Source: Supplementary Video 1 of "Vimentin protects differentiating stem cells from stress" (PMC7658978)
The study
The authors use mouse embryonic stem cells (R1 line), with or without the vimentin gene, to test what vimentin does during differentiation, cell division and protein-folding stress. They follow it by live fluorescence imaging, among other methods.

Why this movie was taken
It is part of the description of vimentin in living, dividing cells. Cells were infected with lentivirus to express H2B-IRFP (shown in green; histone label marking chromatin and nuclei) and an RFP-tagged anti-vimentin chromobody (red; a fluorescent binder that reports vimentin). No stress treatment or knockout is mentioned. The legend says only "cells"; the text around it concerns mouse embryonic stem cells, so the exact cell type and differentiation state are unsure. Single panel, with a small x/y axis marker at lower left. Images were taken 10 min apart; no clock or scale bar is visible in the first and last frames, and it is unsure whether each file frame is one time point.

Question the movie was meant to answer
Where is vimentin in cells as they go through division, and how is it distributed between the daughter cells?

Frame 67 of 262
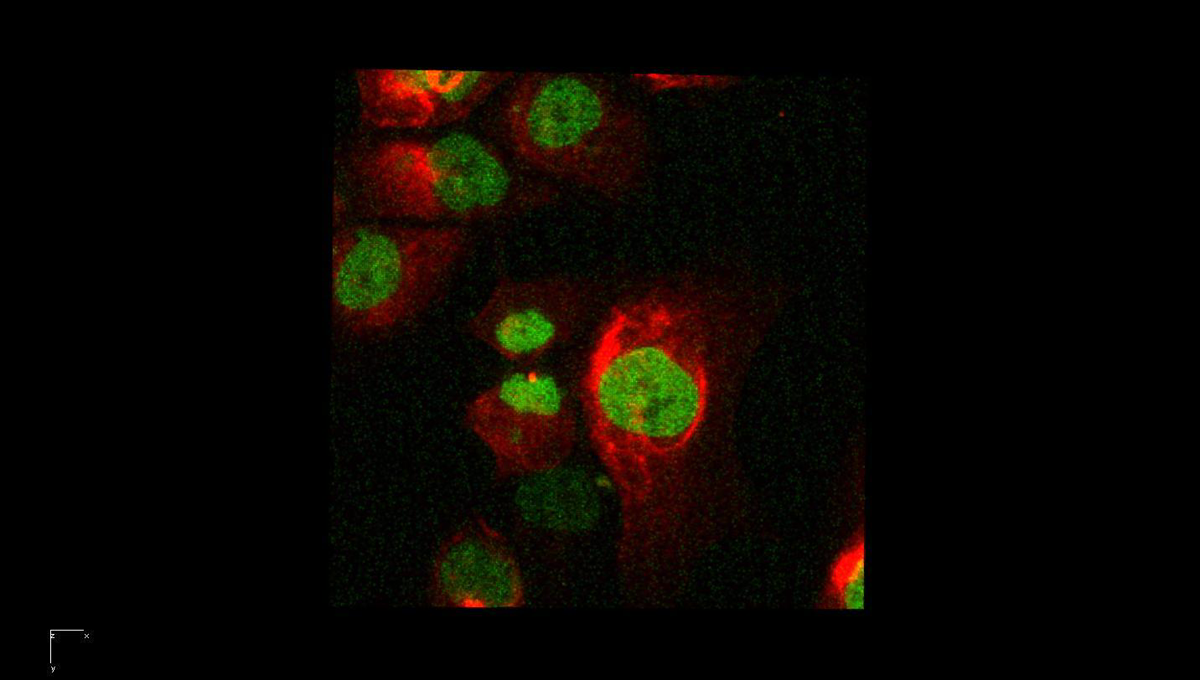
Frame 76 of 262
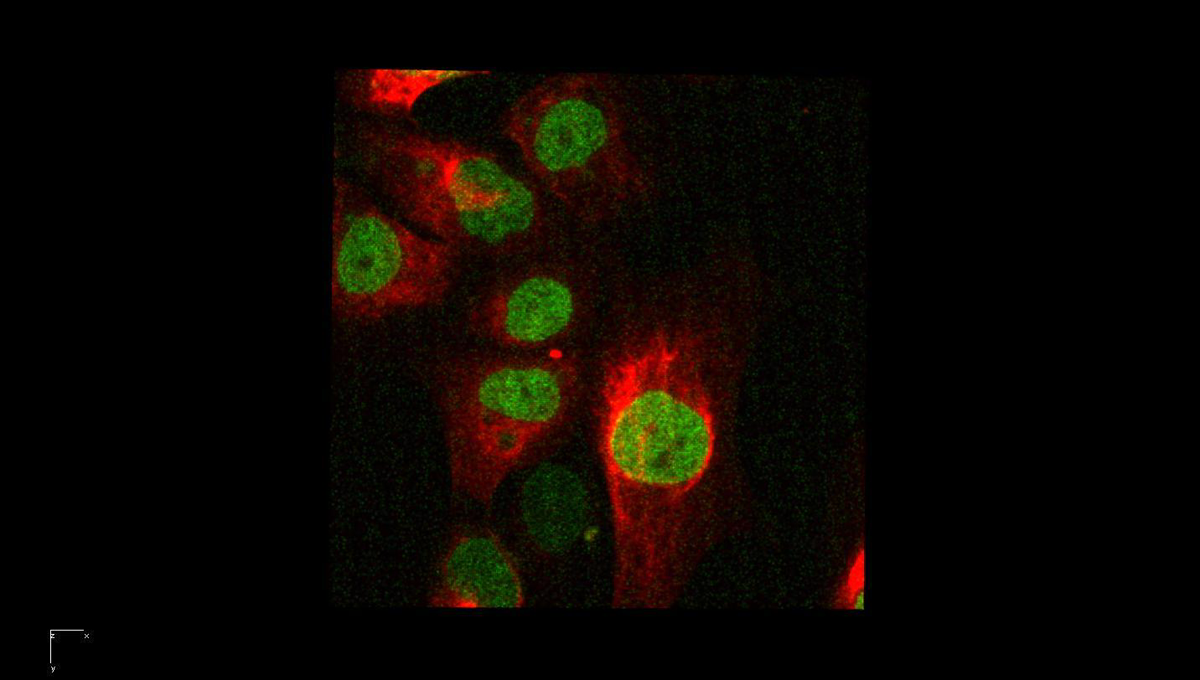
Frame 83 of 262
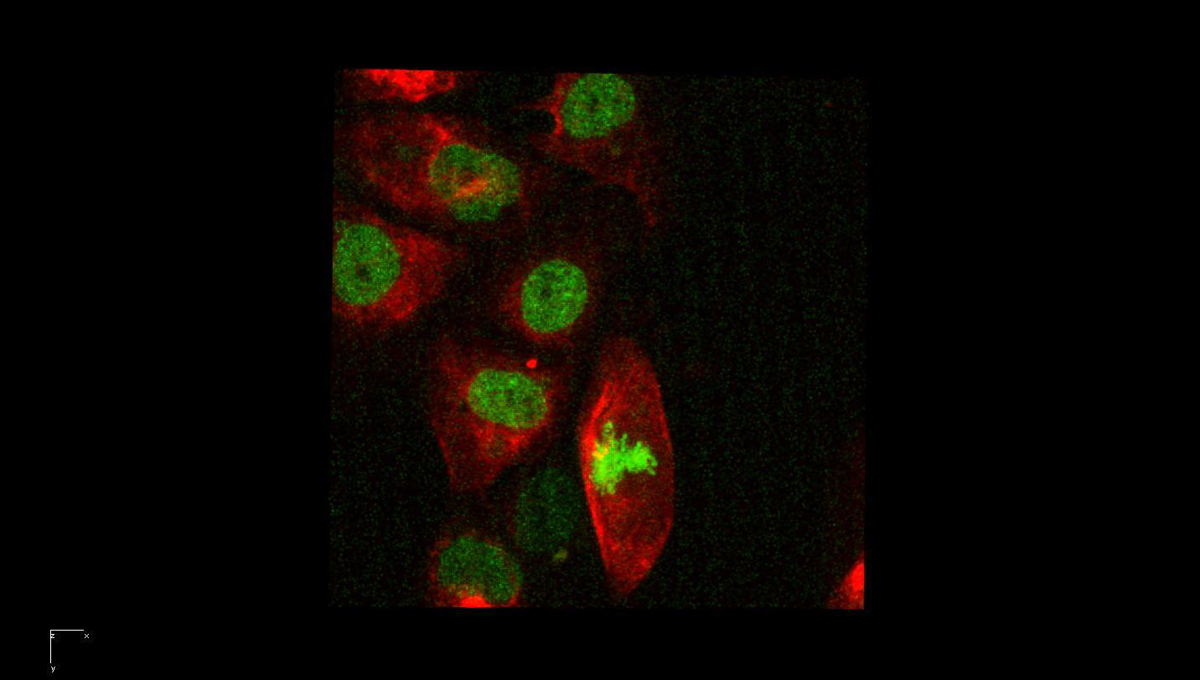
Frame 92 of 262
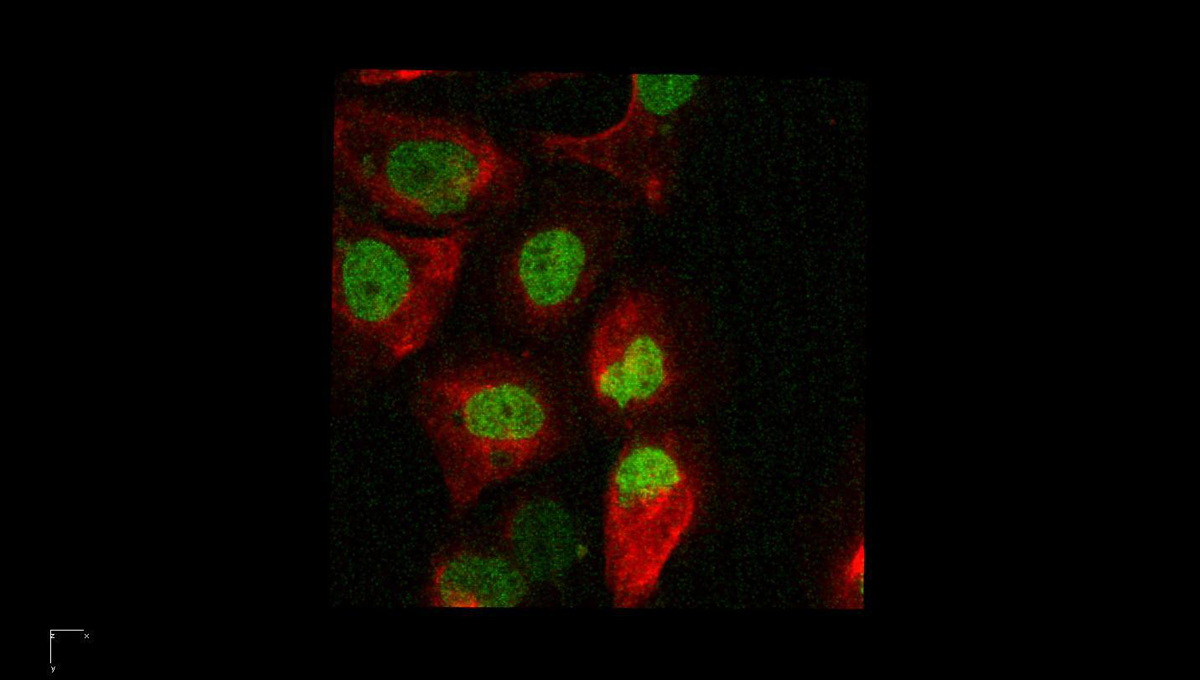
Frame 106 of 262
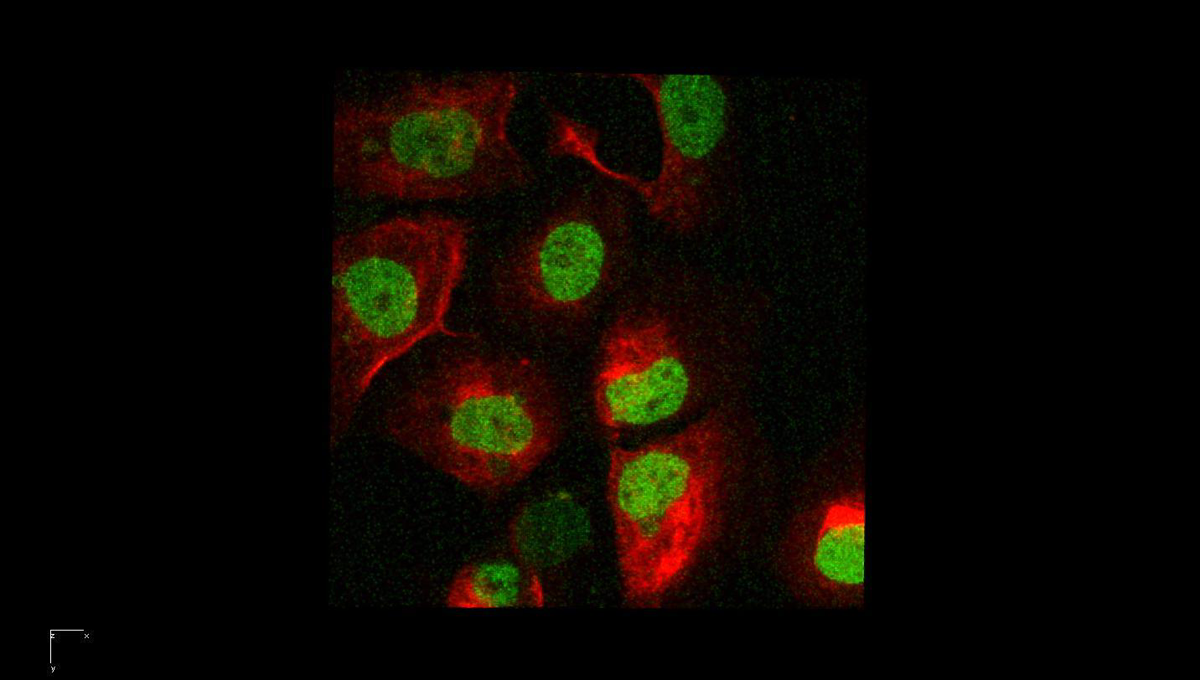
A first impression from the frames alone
Inclusion-like bodies appear to go to the vimentin-richer daughter, and at least one predates mitosis. Seen: at frame 53 a small H2B-positive speck lies beside the intact nucleus. At frame 60 specks lie inside an elongated space outlined by vimentin in the tapering extension. After division the vimentin-rich daughter has similar faint material (frame 67) and a dim round body under its nucleus (frames 75-112); no such body is evident in its sister. In the right central division a dim body also appears in the vimentin-richer daughter (from about frame 97). Known: vimentin cages associate with aggregates, and in some other cells damaged proteins co-segregate with vimentin. Inference: vimentin may hold inclusions in its own half of the cell, so inclusions and filaments are inherited together. A pre-mitotic origin would also mean that the left central body did not arise from an error in that division. Two cases, incomplete linkage through mitosis and a single optical view make this tentative.

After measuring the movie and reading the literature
Nuclear specks: no shown link to vimentin inheritance
In one of two divisions that could be scored, small faint specks carrying the histone label ended up in the daughter with more vimentin, in the other they ended up in or against the daughter with less, and a supposed further example is a bud of the new nucleus, so a link to vimentin is not shown.

First, what is missing. There is no DNA, lamin or lysosome marker, no z-stack, and no scorable knockout division, so what the specks are and what moves them is untested. Only two divisions, both in this movie, can be scored: one goes with the claim, one against it.

The bodies exist. In the left central cell a green speck lies beside the nucleus before division, 11-21 SD above background in frames 53-60, while empty field stays below about 6 SD. Specks or a bud are at this nucleus from frame 1, and a spot leaves the nuclear edge around frames 45-53. At frame 60 it sits in a space outlined by vimentin. From frame 62 a speck lies on the lower side of the chromosomes, and it or its successor stays in the lower daughter to frame 150. That daughter has about twice the vimentin signal. A pre-mitotic origin is likely but not proven: two specks exist before division, and neither can be followed cleanly through frame 61.

The second case does not match. In the right central cell no separate body is evident before mitosis in the frames viewed. The dim body is joined to the re-forming nucleus from about frame 88, just after a bridged anaphase. It looks like a nuclear bud, in the vimentin-richer daughter.

The upper-left division goes the other way. Its upper daughter has 1.2-1.5 times more vimentin, yet the specks lie in, or against the edge of, the lower daughter in frames 39-47. This case is imperfect: the difference is modest, the speck is near the border, and the speck seen before mitosis cannot be linked to the later one. It is enough to stop a rule being claimed from the first cell; it does not show independence.

My reading, at about 0.6, is that these are micronuclei, buds or chromatin fragments inherited by position. This is inferred from the label and their origin at nuclei. Autofluorescent granules remain possible (about 0.23), and vimentin steering is kept at about 0.10.

The paper, the only one I opened, argues that vimentin carries synphilin aggregates to one daughter, with a knockout control; I found nothing there on histone-positive bodies. Micronuclei and buds from bridges, and their later mitoses, are described in the abstract of PMC2851613, and one-sided inheritance of micronuclear fragments in that of PMC10307639. What remains is one division in which speck and vimentin go the same way: real, ordinary, and without a shown link.

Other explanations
1) Vimentin retains inclusions and steers them to its own half (first reader). About 0.10. For: A (1 of 2). Against: C (1 of 2); B has no evident pre-mitotic body. Two divisions cannot measure a bias, so this is unsupported and not disproved.
2) Autofluorescent, lysosomal or debris granules. About 0.23. For: the speck by the dim bottom nucleus looks yellow; A specks have red of 39-103, though vimentin around them may supply it. Against: C speck nearly pure green in frames 40, 42-44 (red 26-28); B is continuous with the nucleus.
3) Protein aggregates (JUNQ). About 0.04. No aggregate reporter here; H2B label does not argue for it.
4) Noise or compression. About 0.02. Against: 8-20 SD over many frames versus at most about 6 SD in empty field.

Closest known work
Opened: only PMC7658978 (source). Same: inclusions said to go with vimentin. Different: reporter protein aggregates with a knockout control, not H2B-positive bodies. What is left as new: one division (A) in which an H2B-positive speck and the larger vimentin share go to the same daughter; not a rule.
Not opened, abstracts or openings only:
PMC2851613: H2B-GFP time-lapse in HeLa; micronuclei after lagging chromatids or bridges, buds from bridges or interphase, and their behaviour at mitosis. Nearest match to bodies A and B; abstract does not mention vimentin.
PMC1750924: aggresomes pass to one daughter.
PMC10307639: micronuclear fragments cluster and go to one daughter via CIP2A-TOPBP1.
PMC6505630, PMC7502055: micronucleus behaviour and fates.
PMC3206950: micronuclei by interphase budding.
The authors' earlier vimentin paper (their ref 26) was not found by search.

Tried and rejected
Fixed-radius tracking of A lost the speck at frames 61 and 65; positions for 62-73 were read from zoomed frames and re-measured locally, so they are hand-seeded. The same automatic tracker also failed for C at frame 33 and from 45-48. The crop in a check missed the cell. A check used poor seeds and was replaced by a check. The bright red dot in cell A sits on the chromosomes and is then left between the daughters (frames 62-76): it does not follow the richer daughter, but its nature is unknown and it is not counted. Movie 2 peaks were too few and weak to score.

